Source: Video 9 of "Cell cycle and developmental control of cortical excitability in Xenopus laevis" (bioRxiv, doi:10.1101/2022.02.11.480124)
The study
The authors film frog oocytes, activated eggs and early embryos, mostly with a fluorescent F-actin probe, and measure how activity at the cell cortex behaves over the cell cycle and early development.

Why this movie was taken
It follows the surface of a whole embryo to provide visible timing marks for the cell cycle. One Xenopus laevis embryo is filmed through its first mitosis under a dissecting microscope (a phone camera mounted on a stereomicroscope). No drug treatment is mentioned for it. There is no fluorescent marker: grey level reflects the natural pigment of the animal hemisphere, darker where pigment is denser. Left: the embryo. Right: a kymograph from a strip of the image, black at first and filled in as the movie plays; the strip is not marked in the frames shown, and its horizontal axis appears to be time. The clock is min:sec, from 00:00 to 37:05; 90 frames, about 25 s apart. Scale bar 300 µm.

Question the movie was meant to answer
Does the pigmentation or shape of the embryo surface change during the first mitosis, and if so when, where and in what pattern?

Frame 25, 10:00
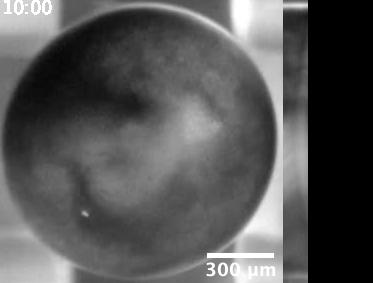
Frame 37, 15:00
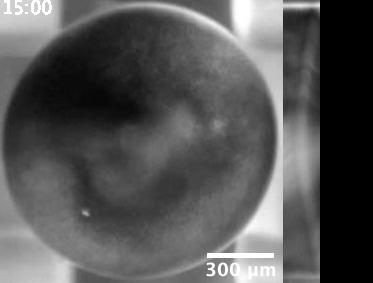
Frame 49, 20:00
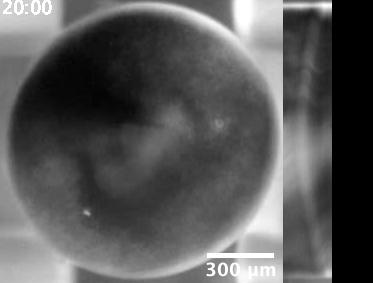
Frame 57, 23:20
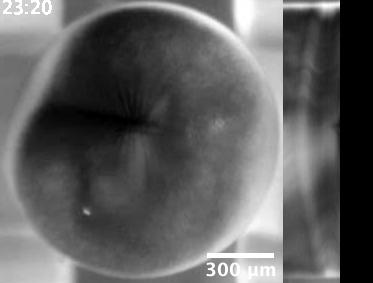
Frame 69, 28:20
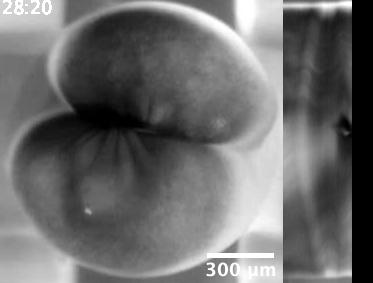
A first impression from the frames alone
A straight pigment edge appears along the future cleavage line several minutes before the furrow. From about 12:30 to 15:50 the dense pigment draws into a wedge with a sharp tip and an increasingly straight lower edge. The first furrow line emerges at that tip at about 19:30, and the later furrow on this flank runs close to that edge. The plane may therefore be marked in the cortex, or both may follow a common axis. Other work shows that in Xenopus the first cleavage tends to pass near the sperm entry point and that pigment gathers on that side, so the wedge could be a sperm-side landmark. Sharpening of an old boundary by the contraction wave could also happen to coincide with the furrow. The alignment is seen; prepatterning is inferred.

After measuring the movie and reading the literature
Pigment border sharpens where egg surface narrows early
In one frog embryo the dark pigment border near the first furrow is present from the start and is not itself the furrow line, but in the ten minutes before a furrow is seen the surface appears to narrow by about a quarter in a band along the coming furrow, more than along almost any other line tested.

This rests on one embryo. It could not be repeated (0 of 3 other movies opened show pigment), and sperm entry, spindle and Rho were not imaged.

The first reader saw the edge of a dark pigment wedge straighten along the future furrow. The wedge and its sharpening are real, but it does not newly appear. The border has nearly the same direction in the first frame, was as straight at 05:00 as at 15:00, and was ragged only around 08:20. The large swing in a simple threshold comes mainly from the whole surface lightening and darkening.

Nor is the border the furrow line. Followed back to 15:00, the cortex that will furrow lies about 45 µm inside the wedge and is turned about 10 degrees, although the scatter between points is nearly as large as the offset. Followed forwards, the border ends 39-49 µm from the furrow. The furrow is first visible at 19:35 near the animal centre, then spreads into the wedge.

Rechecking changed one conclusion. I had called the contraction general. A finer map shows that between 10:00 and 18:20, during the darkening wave that the authors mark as SCWb in Figure 4D, the surface on the future furrow line narrows to about three quarters of its width, while windows away from the line average about no change. Two flow methods and separate patch matching agree, and a control without motion gives almost none. It is seen in all ten windows along the line, on both sides of the centre. Of 234 lines across the embryo, 1-3% narrow as much; before the waves the line is unremarkable.

Some results weaken this. A line at right angles narrows to 0.80-0.81. Within later short intervals the furrow line is often not extreme. On the wedge side the narrowest band lies on the pigment border, where sharpening of a blurred edge could mimic motion. A slight dip of the surface would also foreshorten the band, and there is no depth information.

What is seen is an old border, its sharpening, and an apparent narrowing centred near the future furrow. That the cortex truly contracts there, and why, is untested. A shared axis fits published work: the first cleavage plane follows sperm entry and the pigment pattern, and contraction or flow before furrowing is known in other cells. I found no open paper showing it during the frog's surface contraction wave. Measuring strain in many embryos, with depth and a marked sperm entry point, would decide.

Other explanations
1. Uniform or animal-centred SCWb contraction sharpens an old border; alignment with the furrow is chance, about 30%. For: central lines in all directions narrow to 0.74-0.93 in frames 25-45. A random furrow would fall within 10 deg of one chosen wedge border with probability 0.11, or 0.22 for either (my arithmetic). Against: the furrow direction is the lowest of 12 through the tip with both methods, and few central lines match it. These lines overlap, so the fractions are ranks, not p values.
2. The pigment border itself marks the plane (the first reader's prepattern), about 7%. For: in the wedge half the narrowest band sits at the border. Against: the future furrow cortex is 31-56 µm inside the wedge and about 10 deg off, with no convergence of the two.
3. Tracking, tilt or light artefact, about 8%. For: no depth information, so a slight dip along the line would foreshorten it; the upper background patch varies from 95 to 141. Against: three trackers agree and the no-motion control is near 1.

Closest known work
Nearest: PMC4684228 (opened, passages; X. tropicalis). It states that the first cleavage plane is set by the sperm entry point and animal-vegetal axis, and selects embryos whose first furrow equally bisects the animal pigment, citing Klein 1987 and Masho 1990. Same: pigment pattern and first furrow are related. Differs: no time course before the furrow and no cortical motion; here the furrow leaves most of the dark flank on one side.
PMC5673306 (opened, passages; human cells): furrowing begins with contraction of an equatorial network; it says C. elegans embryos have long-range cortical flow before furrowing (citing Reymann 2016, not opened), and little such flow in human cells. So contraction before a furrow is a known kind.
PMC5636809 (opened, passages): SCWa/SCWb as relaxation then contraction, tied to Cdk1; nothing on furrow direction in the passages read.
PMC13640693 (opened, passages): Xenopus cytoplasm reorganizes at the midplane, with ER depleted beneath an upcoming furrow.
PMC10987785 (opened) and PMC7072840 (opened): sperm entry, rotation and asters; they cite Black and Vincent 1988, Wühr 2010 and Stewart-Savage and Grey 1982, which I did not open.
Left as possibly new: apparent narrowing across the future first furrow during SCWb in a living Xenopus egg, n = 1.

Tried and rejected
My first draft said contraction was general and that nothing in the motion singled out the furrow line; checks contradict it, and I withdraw it. It rested on five windows, which in fact ranged from 0.92 to 1.01 over frames 25-45, with the wedge window narrowing most overall. Steepest-gradient edge: jumps, rejected. Fixed level 35: false rotation. One threshold for all columns: shading bias. TV-L1 drifted about 7 px on a speck over 55 frames, and its fine wedge profile is unstable (values above 2), so it is not used. Back-tracking before frame 25 has sd 14-24 px and is not used for distances. Ten searches found no open paper measuring this; the allowance then ran out.

